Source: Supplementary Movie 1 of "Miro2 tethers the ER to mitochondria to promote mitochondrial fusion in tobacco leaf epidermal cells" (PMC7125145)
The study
The authors use live imaging and optical tweezers in leaf epidermal cells of tobacco (Nicotiana tabacum) to study how mitochondria and the ER relate to each other, and what the Arabidopsis GTPase Miro2 does to mitochondrial shape, number, movement and contact with the ER.

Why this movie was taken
It is a basic view of both organelles together, before any trapping experiment. The cells transiently express two fluorescent markers only: one targeted to the mitochondrial inner membrane (magenta) and one to the ER lumen (green). No Miro2 construct or drug is mentioned for this movie. Single panel, spinning disc confocal. The printed clock runs from 0.0 to 19.9 s over 200 frames, about 0.1 s apart (the methods give 5 frames per second and 100 frames for movies, which does not match this file). Scale bar 5 µm.

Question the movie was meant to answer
How are mitochondria positioned relative to the ER in a living leaf epidermal cell, and how do the two organelles behave over time?

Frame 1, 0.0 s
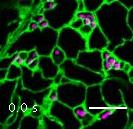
The cortical ER of this leaf epidermal cell spreads as one continuous membrane network through the thin cytoplasm that, in these cells, lies between the plasma membrane and a large vacuole. The lumenal marker fills tubules that meet at three-way junctions and enclose polygons, with small sheet-like patches at some nodes. A broader, denser ER band runs along one side, probably following an actin-rich streaming route. In plant cells, myosin XI motors on actin drive most organelle movement and much ER remodelling, and membrane contact sites can tether the ER to mitochondria for lipid and probably calcium exchange. The movie asks whether mitochondria merely share this space with the ER or stay associated with it as both move.

At this moment the mitochondria, reported by the inner-membrane marker, are separate spheres and short rods, roughly 0.5–0.7 µm wide, as is typical of plant cells. They are unevenly distributed: several sit in tight groups inside small, ER-rich meshes, one lies alone in a small polygon near its tubule wall, and most large polygons hold none. ER curves closely around many of them, suggesting close association. However, contact gaps of tens of nanometres are below optical resolution, so nearness alone does not prove tethering, and one frame cannot show whether the pairing persists.

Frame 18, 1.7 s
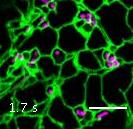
The ER remodels within seconds here, while most mitochondria keep both their places and their ER surroundings. One tubule grows from an edge below the upper mitochondrial group, crosses an empty polygon at roughly 2–3 µm/s and joins the far side by about 1.4 s, splitting the mesh. That speed fits myosin pulling membrane along actin, followed by membrane fusion, though neither is labelled. Elsewhere, ER strands sweep through the cell's cortex, and the dense side band loosens into separate tubules, so it was a transient arrangement.

The lone mitochondrion and the two large groups barely shift, perhaps because they are anchored. Below the lone one, another mitochondrion moves about 1 µm and its close-fitting ER moves with it. This strengthens the case for association beyond shared space, but tethering and joint drag by flowing cytoplasm would look alike. Some empty polygons are equally steady, so mitochondria alone do not explain ER stability.

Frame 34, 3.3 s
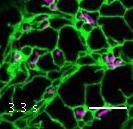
The ER now reroutes much of its network within 1.6 s while most mitochondria hardly move. From the ER edge beside the upper mitochondrial group, a tubule crosses a large empty polygon at roughly 5 µm/s and joins the far side by about 2.5 s. A thicker strand then extends from the mitochondria-rich ER near the side band and reaches that same group by about 3.0 s. Centrally, sheet-like ER drains into strands, and a dense diagonal bundle assembles. Such fast, directed growth suggests myosin pulling along actin, which is unlabelled. Below the right-hand group, a junction slides from the polygon's upper edge onto a neighbouring tubule, so junctions are mobile.

The lone mitochondrion keeps its ER mesh, and the one below it stays bordered by ER although the adjoining sheet becomes strands. The ER loop around the side rod opens and re-forms wider while the rod stays put. Mitochondria therefore remain near ER whose membranes partly rearrange around them, which fits local anchoring or renewable contacts, but does not distinguish the two.

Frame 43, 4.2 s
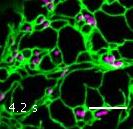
The ER now abandons one trunk route for another within a second. The diagonal bundle that had just assembled thins to separate tubules by about 4.0 s, while parallel strands gather into a path linking the left-hand mitochondria-rich ER to the right-hand group. ER flux probably follows shifting myosin activity on actin, or moving actin bundles, neither of which is labelled. ER below the upper group narrows to a thread by 3.8 s, then refills as a broad strand.

A dim, probably slightly out-of-focus mitochondrion travels along this new route from about 3.4 s, covering roughly 4 µm, at first near 10 µm/s and then slowing to 1–2 µm/s, so ER and some mitochondria apparently share transport tracks. The mitochondrion beside the dissolving bundle stays put, keeping ER around it, so it is not simply carried by the bundle. In the upper left, two mitochondria shift and tight ER loops persist around them. The side "rod" now resolves into two bodies, more likely neighbours separating than proven fission.

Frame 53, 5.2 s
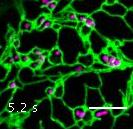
Mitochondria here share the ER's routes but start and stop separately. The dim mitochondrion on the left-to-right route advances about 2 µm in uneven steps, fast, then slow, then fast again after 5.0 s, and ends between two ER strands that part around it. Another, at the left edge, waits until about 4.5 s, runs roughly 2 µm at about 4 µm/s, then halts where ER tubules meet. Such stop-and-go travel suggests intermittent engagement with myosin-driven transport rather than uniform flow, though local streaming could vary too. ER contact may also help arrest the second, but one stop cannot show that.

Near the centre, a broad ER band beside the long-stationary mitochondrion appears by 4.9 s and is gone by 5.2 s, yet a tight ER ring persists around it, favouring a local association over chance overlap with passing ER. One upper-group mitochondrion shifts about 1 µm leftward as neighbouring ER strands shift the same way. The right-hand group lines up within its ER pocket, so neighbours can rearrange while the cluster stays put.

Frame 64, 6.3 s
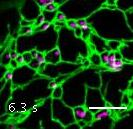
The travelling mitochondrion now catches up with another cluster: it runs along the ER strands at roughly 5 µm/s, arrives beneath the right-hand group by about 5.8 s, then slows to 2–3 µm/s and creeps on along the group's lower edge without stopping. The group's residents shift only slightly. Brief ER contacts, crowding or weaker myosin drive could each slow it, so residents may hinder a passing neighbour, but nothing here shows that it has been captured.

The upper group slides 1–1.5 µm leftward, its leaders accelerating late, each still bordered by ER. The long-stationary central mitochondrion moves about 0.9 µm after 5.9 s and its tight ER ring goes with it, while the adjoining empty mesh does not follow; this is stronger evidence for attachment, though drag within a shared pocket remains possible. The left-edge mitochondrion moves on another 1.5 µm by 5.9 s, so its earlier halt was only a brief pause and supports ER arrest weakly.

Beside the right-hand group, one mesh collapses into small loops and a neat ring forms with no mitochondrion inside; it may hold an unlabelled organelle, so ER rings are not specific to mitochondria.

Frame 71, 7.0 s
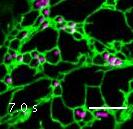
The travelling mitochondrion passes the right-hand group: after 6.4 s it speeds up to about 10 µm/s and leaves the field by about 6.7 s, while three residents stay lined up against ER. Being close to a cluster and its ER therefore does not stop a mitochondrion that is still being driven, probably by myosin on actin; residents and travellers differ in anchoring, motor engagement or depth.

In the upper group, the trailing mitochondria shift 1.3–1.7 µm leftward, mostly after 6.6 s. One small ER loop beneath them collapses while its empty neighbour lags behind, and fine tubules now span the gap to the ER wall. These could be drawn out by attached mitochondria or be remnants of local remodelling.

The central mitochondrion's tight ring no longer resolves as complete by about 6.6 s, yet it stays at the apex of a small mesh, so its association does not require full wrapping. The empty ring beside the right-hand group widens into an ordinary mesh, while the lone mitochondrion and its polygon hold steady.

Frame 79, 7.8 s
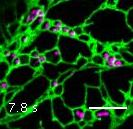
The upper mitochondrial group now stretches into a file along its ER strand. A separate cluster, coming in from beyond the field, moves about 1.6 µm down into the left ER band at roughly 2 µm/s and takes the lead, while the group's own members respond separately: one barely shifts, and two more slip about 0.7 µm leftward, mostly after 7.5 s. The ER sheet between them opens into small pockets, each holding a mitochondrion. This fits sliding or renewable contacts along ER better than one rigid unit. The empty loop behind them moves the other way, so local ER and mitochondria do not simply drift together.

A mitochondrion in the left band ends up in a small hole as sheet-like ER thickens around it. The central mitochondrion stays put and again looks enclosed, even as a dense bundle gathers beside it and the old trunk splits into separate tubules. The right-hand trio also holds while its underlying trunk thins, so its position probably does not depend on that bulky bundle.

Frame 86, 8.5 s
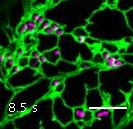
The upper file of mitochondria now breaks apart, because neighbours on one ER strand move in opposite directions. The rearmost, which had been following the group leftward, reverses and travels about 1.4 µm rightward at a steady 2 µm/s, staying at the edge of an ER loop. The next one shifts about 0.7 µm left, and the ER between them thins to a single tubule. Such splitting argues against uniform streaming and fits local pulling by myosin on separate actin tracks, although neither is labelled. The leading pair meanwhile descends another 1.5–2 µm inside an elongated ER pocket.

In the left band, one mitochondrion runs about 1.7 µm and stops by 8.3 s, keeping ER close while the sheet behind it opens into strands and then small loops. A left-to-right trunk reassembles just above the central mitochondrion, and an ER sheet thickens below it, yet it barely moves. The right-hand trio also holds as nearby tubules consolidate into sheets. ER shape can thus change around a mitochondrion without displacing it.

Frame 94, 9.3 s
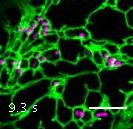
The upper mitochondria close ranks again, apart from the rearmost one. Several trailing members slide 1.5–2 µm leftward at roughly 2–2.5 µm/s while the leaders barely advance, so the file packs into a compact cluster with ER between and around its members. The rearmost stops its run and stays in its loop, which lengthens toward the cluster, so the earlier break-up was selective and may only be temporary.

Below them, ER sweeps through the large empty mesh and the left band combs into strands fanning from a bright node, probably as myosin pulls membrane along actin. The small ER rings beside this flow hold their places, with mitochondria in or beside most. One empty ring is equally stable, suggesting local ER anchoring not specific to mitochondria.

The dim mitochondrion on the left-to-right trunk leaves it, moving about 1.3 µm at 4 µm/s after 9.0 s. Its bordering tubule shifts alongside, consistent with attachment or shared pulling. The trunk thins to a tubule, yet the central mitochondrion and right-hand trio stay.

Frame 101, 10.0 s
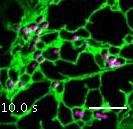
ER and mitochondria now flow together down the left band, while neighbours beside that flow stay put. The bright ER node swells into a sheet by 9.8 s, then opens into a finer mesh. Two mitochondria pair up by about 9.5 s below it, then slow and separate, each still bordered by ER; where the second came from is unclear. The empty ring I called stable moves about 1.8 µm the same way, so that stability was temporary and shared motion alone is weak evidence for mitochondrial tethering. Local streaming or a common myosin-driven pull would explain both.

The upper cluster strings out again: its lower members descend 1.3–1.6 µm along ER, at roughly 2 µm/s, toward the mitochondria held in small rings, which barely move. The rearmost mitochondrion shifts about 1 µm back toward the cluster, mostly after 9.6 s, so the break-up was partly reversible. The left-to-right ER trunk rebuilds and straightens past the right-hand trio by 9.6 s, yet the trio and central mitochondrion again hold their places.

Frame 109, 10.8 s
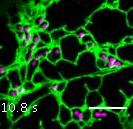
The ER now stretches the left band into long tubules, while neighbouring mitochondria follow different paths. Its broad sheet opens by 10.3 s; membrane then gathers into an upper node joined to the lower ER by long, near-parallel tubules, consistent with sustained pulling, probably by myosin on unlabelled actin. A mitochondrion enters at the left edge by 10.7 s beside a newly thickened ER strand. Lower down, a pair shifts only about 1 µm and keeps close ER as the sheet above them is lost.

The two mitochondria in small rings draw together after 10.3 s, and their rings give way to one spindle-shaped ER pocket holding an elongated, dim profile. Overlap or stretching could explain it; fusion is not shown. The mitochondrion just below stays near its pocket's upper end.

The rearmost mitochondrion reverses again, moving about 0.9 µm away from the cluster, fastest at 10.1–10.3 s, as the empty loop beside it shifts too. Shared pulling therefore remains as plausible as tethering. The right-hand trio largely holds while its trunk thins.

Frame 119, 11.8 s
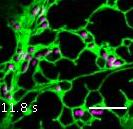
A fresh pulse of transport runs down the left ER band, carrying most of the upper mitochondrial cluster about 1.5–2.5 µm toward the small-pocket group, fastest after about 11.1 s. One or two further mitochondria enter along the band's upper end from 11.3 s, while the adjacent pair holds its place. The long tubules close into one dense strand, fitting continued myosin-driven flow along actin, both unlabelled. The left-edge mitochondrion waits until 11.3 s, then moves about 1.3 µm inward, so neighbours still start separately.

Beside this flow, the mitochondria in the spindle-shaped pocket and just below it barely move, although the lower pocket opens from a narrow slot into a wide mesh. That favours local anchoring, not physical caging. A mitochondrion next to them descends about 1.5 µm with a curved ER tubule along its flank.

The small ER ring near the rearmost mitochondrion holds dim inner-membrane signal that brightens at about 11.2 s; this is probably the mitochondrion that left the left-to-right trunk earlier and has settled here. The larger loop between the two stays empty, so ER loops without mitochondria do occur beside ones that hold them.

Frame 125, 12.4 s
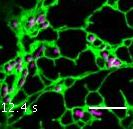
The ER here lengthens alongside a moving mitochondrion. Beside the left band, the mitochondrion flanked by a curved tubule descends another 2 µm at roughly 3 µm/s, and the tubule's hooked lower end advances with it while a second mitochondrion follows along the same tubule. Attachment, or myosin pulling both along shared actin, would explain this. Only a micron away, the mitochondrion in the wide mesh shifts less than 0.5 µm, so the drive is very local.

The profile in the spindle-shaped pocket resolves into two bodies by about 12.0 s, favouring neighbouring mitochondria over the fusion or stretching I considered earlier. They then swing together as their ER pocket reshapes.

The rearmost mitochondrion moves about 1.1 µm toward the right-hand group inside a close ER ring, and adjacent small loops shift the same way, so shared drag remains possible. ER refills the left-to-right trunk after 12.1 s, yet the central mitochondrion and right-hand trio still hold.

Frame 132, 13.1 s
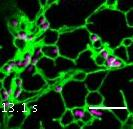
The ER keeps flowing through the left band after the mitochondria on it have stopped. One mitochondrion, closely followed by another, leaves the upper cluster and descends about 2 µm at roughly 5 µm/s. By 12.8 s the leader halts above a newly rounded ER mesh. ER below it then thickens into a sheet reaching the small-pocket group, so the two organelles probably share a drive, though not one rigid coupling. The two mitochondria left behind barely move.

Lower down, the pair on the curved tubule descends another 1.5 µm, and the tubule re-forms as small loops close around them. Two pocket mitochondria meet as one curved profile at 13.1 s; overlap is as likely as fusion. The spindle-pocket pair again looks like two bodies.

The central mitochondrion holds while the ER sheet beside it disappears and the neighbouring tubule's junction slides about 0.5 µm to meet it. This fits a local anchor for the ER at or near the mitochondrion, although tubule tension could also pull the junction there.

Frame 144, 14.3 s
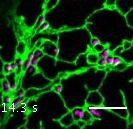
The left ER band now shows that ER and mitochondria do not have to travel as one. The pair that had just run down and halted above the rounded mesh reverses from about 13.3 s; its leader runs back roughly 2 µm at about 3 µm/s, its follower seems to go with it, and both fade by 14.1 s, probably leaving the focal plane. The two mitochondria beside them that never made the descent stay put. The ER the pair crossed stays and combs into strands. Myosin pulling on other actin tracks, neither labelled, would explain this.

The curved profile in the pocket group resolves into two bodies by 13.3 s, so it was overlap, not fusion. The upper body slides about 1 µm away, then returns.

Around the lone mitochondrion, ER detaches, arches and re-forms the mesh, yet the mitochondrion stays by its tubule wall. The central mitochondrion also holds: nearby strands close into a dense trunk by 13.9 s, and a tight ring again surrounds it. This favours a renewable local association. The right-hand trio now resolves as four bodies, the number this group showed in the first seconds, so separation of overlapping neighbours is likelier than fission.

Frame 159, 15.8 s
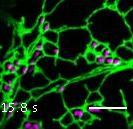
The ER pushes a pulse of membrane along the left-to-right trunk while the mitochondria beside it stay put. The thickened segment runs about 6 µm rightward at roughly 5 µm/s, reaching the field edge by 15.6–15.8 s, and leaves parallel tubules behind. A tubule below the trunk extends from about 14.9 s and merges with it by 15.6 s. Myosin pulling membrane along bundled, unlabelled actin would explain both. The right-hand four shift under 0.5 µm as the pulse passes just beneath them, so a nearby ER stream alone does not drag them. They now stand clearly apart, as expected of neighbours that had overlapped.

The central mitochondrion loses its tight ring and moves about 0.4 µm; the tubule ending on it shifts equally, consistent with a persistent point attachment. In the left pocket group, one mitochondrion climbs about 1.5 µm at 2 µm/s while a neighbour descends about 0.7 µm, again indicating individual transport. Two more enter at the lower edge, already bordered by ER.

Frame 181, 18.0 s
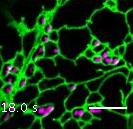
The ER now rebuilds its left band into one continuous trunk while mitochondria beside it part ways. From 16.2 s, membrane thickens the band's upper end, fitting renewed myosin-driven flow along unlabelled actin. One mitochondrion climbs about 1.8 µm by 16.9 s, meets a neighbour, then slips back 0.5 µm. Lower down, a close pair splits: after 16.9 s one descends about 1.5 µm along the trunk, while the other stays and an ER ring resolves around it by 17.3 s. ER rings can therefore appear around mitochondria that are not moving.

The central mitochondrion moves about 1.6 µm rightward, almost all of it by 16.7 s, then stops. The tubule below it bends as its upper end follows and its lower junction stays, and it still ends on the mitochondrion after the stop, strengthening the case for attachment, although a shared pull from the merging strands remains possible.

The right-hand trunk splits and thins, yet the mitochondrial group beside it keeps its place in its own ER loops. The cluster from the lower edge pauses, then runs about 1.7 µm after 17.6 s, still bordered by ER.

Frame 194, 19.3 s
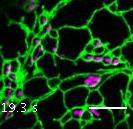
A strong burst of transport now overrides the central mitochondrion's long residence. The cluster from the lower edge travels a little over 7 µm toward the right-hand trunk, peaking near 7 µm/s, probably driven by myosin on unlabelled actin. The central mitochondrion shifts about 0.5 µm at 18.3–18.5 s, just before the cluster meets it at about 18.6 s; by 18.9 s that body is no longer separate and the cluster's outline has grown by about a third. It was probably swept into the cluster, so any anchor was reversible, though overlap or a change of focus could also explain this; fusion is not shown. ER gathers along the cluster's flank and wake, then settles into a lens-shaped pocket around it and a bundle behind. This fits attachment, shared drive or entrainment by streaming.

In the right-hand group, the two leftmost mitochondria slide about 1 µm left, mostly by 18.6 s, forming a line inside a lengthening ER pocket while the other two stay. The left trunk condenses into a sheet; beside it, a mitochondrion descends about 1.4 µm, still ringed by ER.

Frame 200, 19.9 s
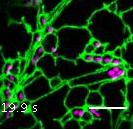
The ER and the travelling mitochondrial cluster now run together toward the right-hand group, in an uneven burst. The cluster covers about 3 µm, approaching 9–10 µm/s between 19.4 and 19.6 s, nearly stalls until 19.8 s, then edges on beside an ER junction. This fits myosin-driven transport along unlabelled actin, with crowding, ER contact or motor release possibly causing the stall. The cluster stretches during its run, then resolves into three or four bodies, favouring packed neighbours over fusion. Its lens-shaped ER pocket lengthens and its lower border re-forms as a straighter tubule, while ER strands gather between cluster and residents.

The four lined-up residents barely move as it arrives. A dim mitochondrion comes into view across the tubule wall from the lone one by about 19.5 s and stays within about 0.8 µm of it, probably rising into focus. On the left, the ER sheet combs into strands and a small ring opens into its neighbouring mesh, yet most mitochondria there hold.

Over these 20 s, mitochondria remain mostly beside or within ER through both rest and transport, although membranes and positions change. That supports a persistent but renewable association; shared actin routes and drag still prevent this movie from proving tethering.

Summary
The cortical ER and mitochondria share the thin cytoplasm of this epidermal cell. Probably, myosin on unlabelled actin drives both, while local anchors hold some parts still. At 0.0 s, spherical and short rod-shaped mitochondria sit mostly in small ER-rich meshes, and most large polygons are empty. From 0 to 5 s, tubules cross polygons at 2–5 µm/s and trunks form and dissolve, while most mitochondria stay put and one dim traveller sets off along a new trunk at 3.4 s. From 5 to 9 s, this traveller slows beneath the right-hand group, passes it and leaves by 6.7 s, and the upper group slides, strings out and splits. From 9 to 15 s, transport down the left band carries some mitochondria past nearly stationary neighbours, and one pair runs back after 13.3 s. The central mitochondrion mostly holds as its ER ring repeatedly changes, and an ER pulse crosses the right-hand trunk at 14.3–15.8 s. At 18–19.9 s a mitochondrial cluster travels along this route, peaking near 9–10 µm/s, and probably sweeps up the central mitochondrion. Two mitochondria, the lone one in the central polygon and one in the lower mesh, shift only about 0.5 µm or less over the whole movie.

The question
Mitochondria lie mostly beside ER tubules or inside small ER meshes, and stay close to ER whether resting or moving (0.0, 6.3, 10.0, 13.1 and 19.9 s). In 20 frames spread over the movie, about 99% of detected mitochondria lay within 0.5 µm of ER, against about 68% of random points. The association is dynamic: ER rings open and re-form, sheets drain away, and neighbours on one strand part (8.5 s). Some ER moves with mitochondria (6.3, 12.4, 15.8–18.0 s), yet ER also flows past stationary ones (13.1, 15.8 s) and mitochondria run back over ER that stays (14.3 s). The movie answers the positioning and behaviour question clearly in this one cell region, but tethering only partly. Shared tracks, streaming and confinement could also keep the organelles together: in a related tobacco, an inert tracer streams about as fast as mitochondria [PMC4591342]. Contact gaps are unresolved, and nothing here pulls on one organelle alone.

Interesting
1. Some ER tips stay fixed while the network changes. A free tubule end near the right side keeps its place throughout the movie, although other tubules join and leave it, and a short stub on the large upper-right polygon persists from about 6.3 s. These may be ER–plasma membrane anchors, which in other plant studies contain VAP27, NET3C and SYT1 [PMC6355705, PMC5100027]. The fixed position is clear; its identity is a guess. Test by co-imaging VAP27, NET3C or SYT1.

2. An ER junction slid to the central mitochondrion by 13.1 s, and a tubule then ended on it until about 18 s, bending as the mitochondrion moved 1.6 µm, which suggests a point contact. Confidence is moderate, from one example. In a companion movie of the same study, a trapped mitochondrion draws out an ER tubule with actin disrupted, so such attachments can occur. Test by trapping this kind of mitochondrion and asking whether the same tubule follows.

3. Several mitochondria travelled as a packed cluster after 18 s, about as fast as the fastest single traveller, while the right-hand residents ended in single file within an ER pocket. These bursts far exceed mean mitochondrial velocities of 0.6–1.5 µm/s reported for organelles in a related tobacco [PMC4591342], although means include slow phases. Adhesion, shared motors or ER confinement could explain the joint movement. That movement is clear; the mechanism is not. Test with actin and myosin XI labels, myosin inhibition, and photoconversion of single mitochondria.

